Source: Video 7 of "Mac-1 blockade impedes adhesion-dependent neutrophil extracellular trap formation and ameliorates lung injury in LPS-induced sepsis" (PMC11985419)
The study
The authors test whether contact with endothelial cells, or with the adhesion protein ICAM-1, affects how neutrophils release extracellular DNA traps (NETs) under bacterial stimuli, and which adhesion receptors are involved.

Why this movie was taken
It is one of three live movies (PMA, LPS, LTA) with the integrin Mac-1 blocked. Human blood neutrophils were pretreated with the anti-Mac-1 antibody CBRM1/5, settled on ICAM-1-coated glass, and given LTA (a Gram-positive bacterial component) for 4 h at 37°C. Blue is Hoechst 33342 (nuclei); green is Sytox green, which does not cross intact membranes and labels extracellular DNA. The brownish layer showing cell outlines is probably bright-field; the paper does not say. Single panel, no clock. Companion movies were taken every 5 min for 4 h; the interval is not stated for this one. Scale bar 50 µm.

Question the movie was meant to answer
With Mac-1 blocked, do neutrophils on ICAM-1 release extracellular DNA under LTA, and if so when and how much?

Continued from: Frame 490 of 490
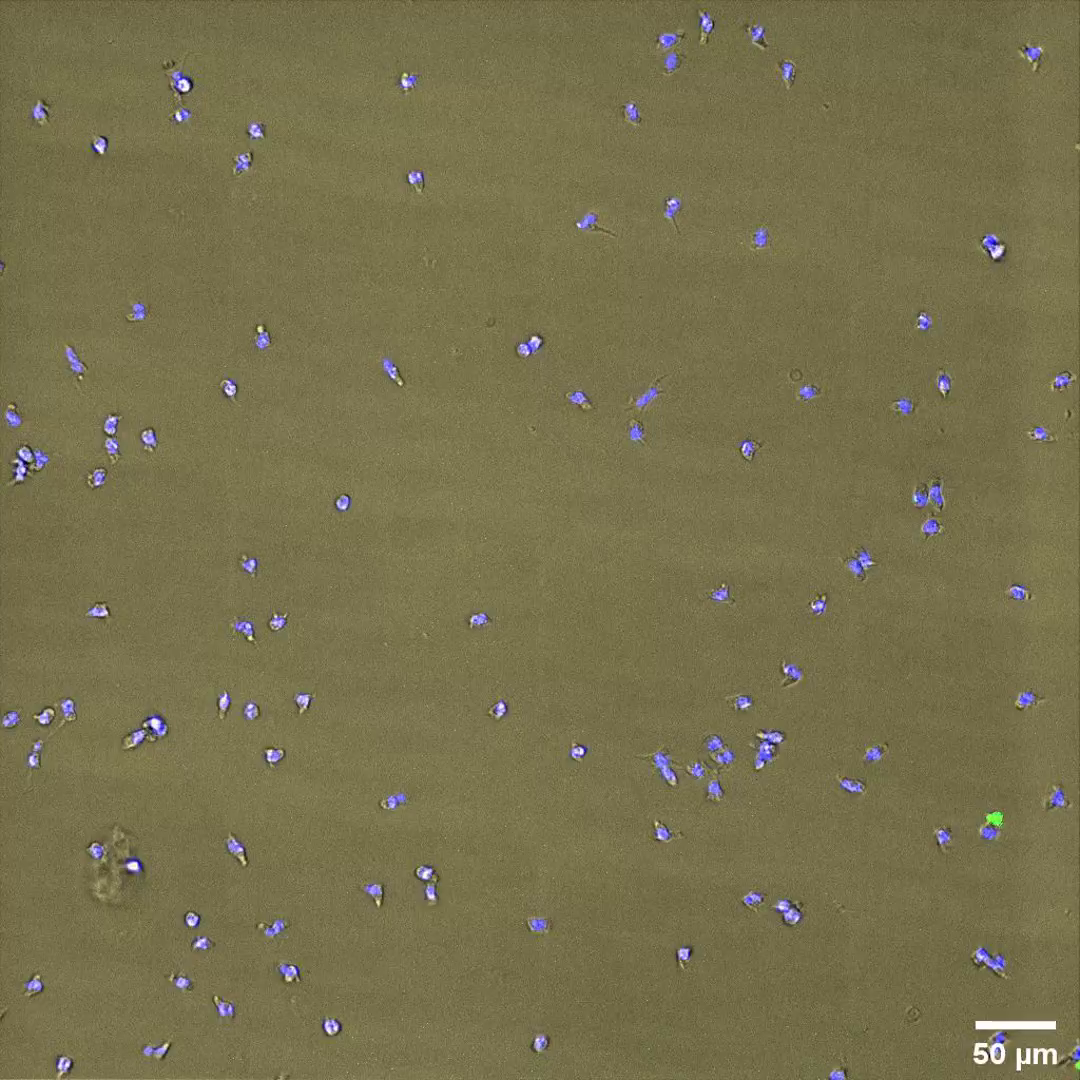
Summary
Human neutrophils on ICAM-1 stayed motile and largely intact throughout, so blocking Mac-1 did not stop them crawling under LTA. Only about 4% of nuclei lay within 3 µm of a previous nuclear position from one image to the next. They probably gripped through LFA-1, as human neutrophils do on ICAM-1 when Mac-1 is blocked [PMC10651737], though no receptor is visible. The times below assume 5-minute sampling. From the first interval to about 240 min, cells stretched, moved, and formed and left small groups, while their Hoechst-stained nuclei stayed compact and excluded Sytox.

The first Sytox-positive body appeared at about 45 min. It lay about 370 µm away one image later, so it probably floated in. From about 60 min neutrophils touched it, and it usually moved toward the touching cell. It grew a strand (75–80 min), shed pieces, and shrank from about 40 µm across to roughly 10 µm by 235 min. Sticky chromatin towed and torn by crawling cells fits best, but drift contributes at times. A second body appeared at about 175–185 min and was gone by 190 min.

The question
The movie answers this partly. Some extracellular DNA or leaky dead-cell material is present from about 45 min (frames 101–111), but I saw no resident neutrophil decondense its nucleus and release a NET. Frames 141, 261 and 390 show one main Sytox-positive body, smaller each time, among Sytox-negative cells. Frame 490 shows it smaller still, with a sliver of unknown origin at the field edge. In this field, release by about a hundred neutrophils was therefore rare or absent over 4 h. Thin, dim strands, release outside the field, or brief events between images could be missed.

The companion movies give some comparison. Under LTA without the antibody, a similar number of cells went from no Sytox-positive objects to about 18 by 4 h, including an adherent cell whose nucleus swelled and then filled with Sytox in place. PMA with the same antibody gave about 60, so such imaging detects release and the antibody does not prevent it under every stimulus. LPS with the antibody gave about 6, and unstimulated cells 3. This fits less release under LTA when Mac-1 is blocked. With one field each, donors that may differ and no isotype control, it cannot prove that the block is the cause.

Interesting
First, neutrophils probably tow extracellular DNA without activated Mac-1. In 26 of 30 steps with a visible contact, the body moved toward the touching side, more often than chance, and late in the movie contact came before the matching move (frames 441–480). Yet it also moved 8–18 µm per image with no visible contact (frames 201–240), so drift or unseen strands contribute. I am fairly confident. Faster imaging with tracked cells, beside fixed cells or an actin inhibitor, would separate traction from drift; DNase should free the cargo if DNA is the link.

Second, the DNA body shrank as cells handled it, from about 1,050 to 70 µm² in area, with over half of the remainder lost between about 80 and 95 min (frames 161–200). Late in the movie one distant neutrophil intermittently showed a faint Sytox-positive point at its edge (frames 391–490), perhaps an attached or ingested scrap. Tearing, uptake or digestion could explain the loss, but compaction, bleaching or loss of pieces would look similar. I am confident of the smaller area, not the cause. Unsaturated z-stacks of labelled DNA, with uptake and nuclease inhibitors, would test this.

Third, these cells were the most mobile in the five movies compared. About 70% of nuclei stayed within 3 µm between images under unblocked LTA, and about half without stimulation. Mac-1 may anchor LTA-stimulated cells, and anchoring may favour NET release. My confidence is low: with the same antibody, LPS-treated cells moved less (36% stayed) and PMA-treated cells hardly moved. Tracking donor-matched cells with isotype antibody, Mac-1 block and LFA-1 block would test it.

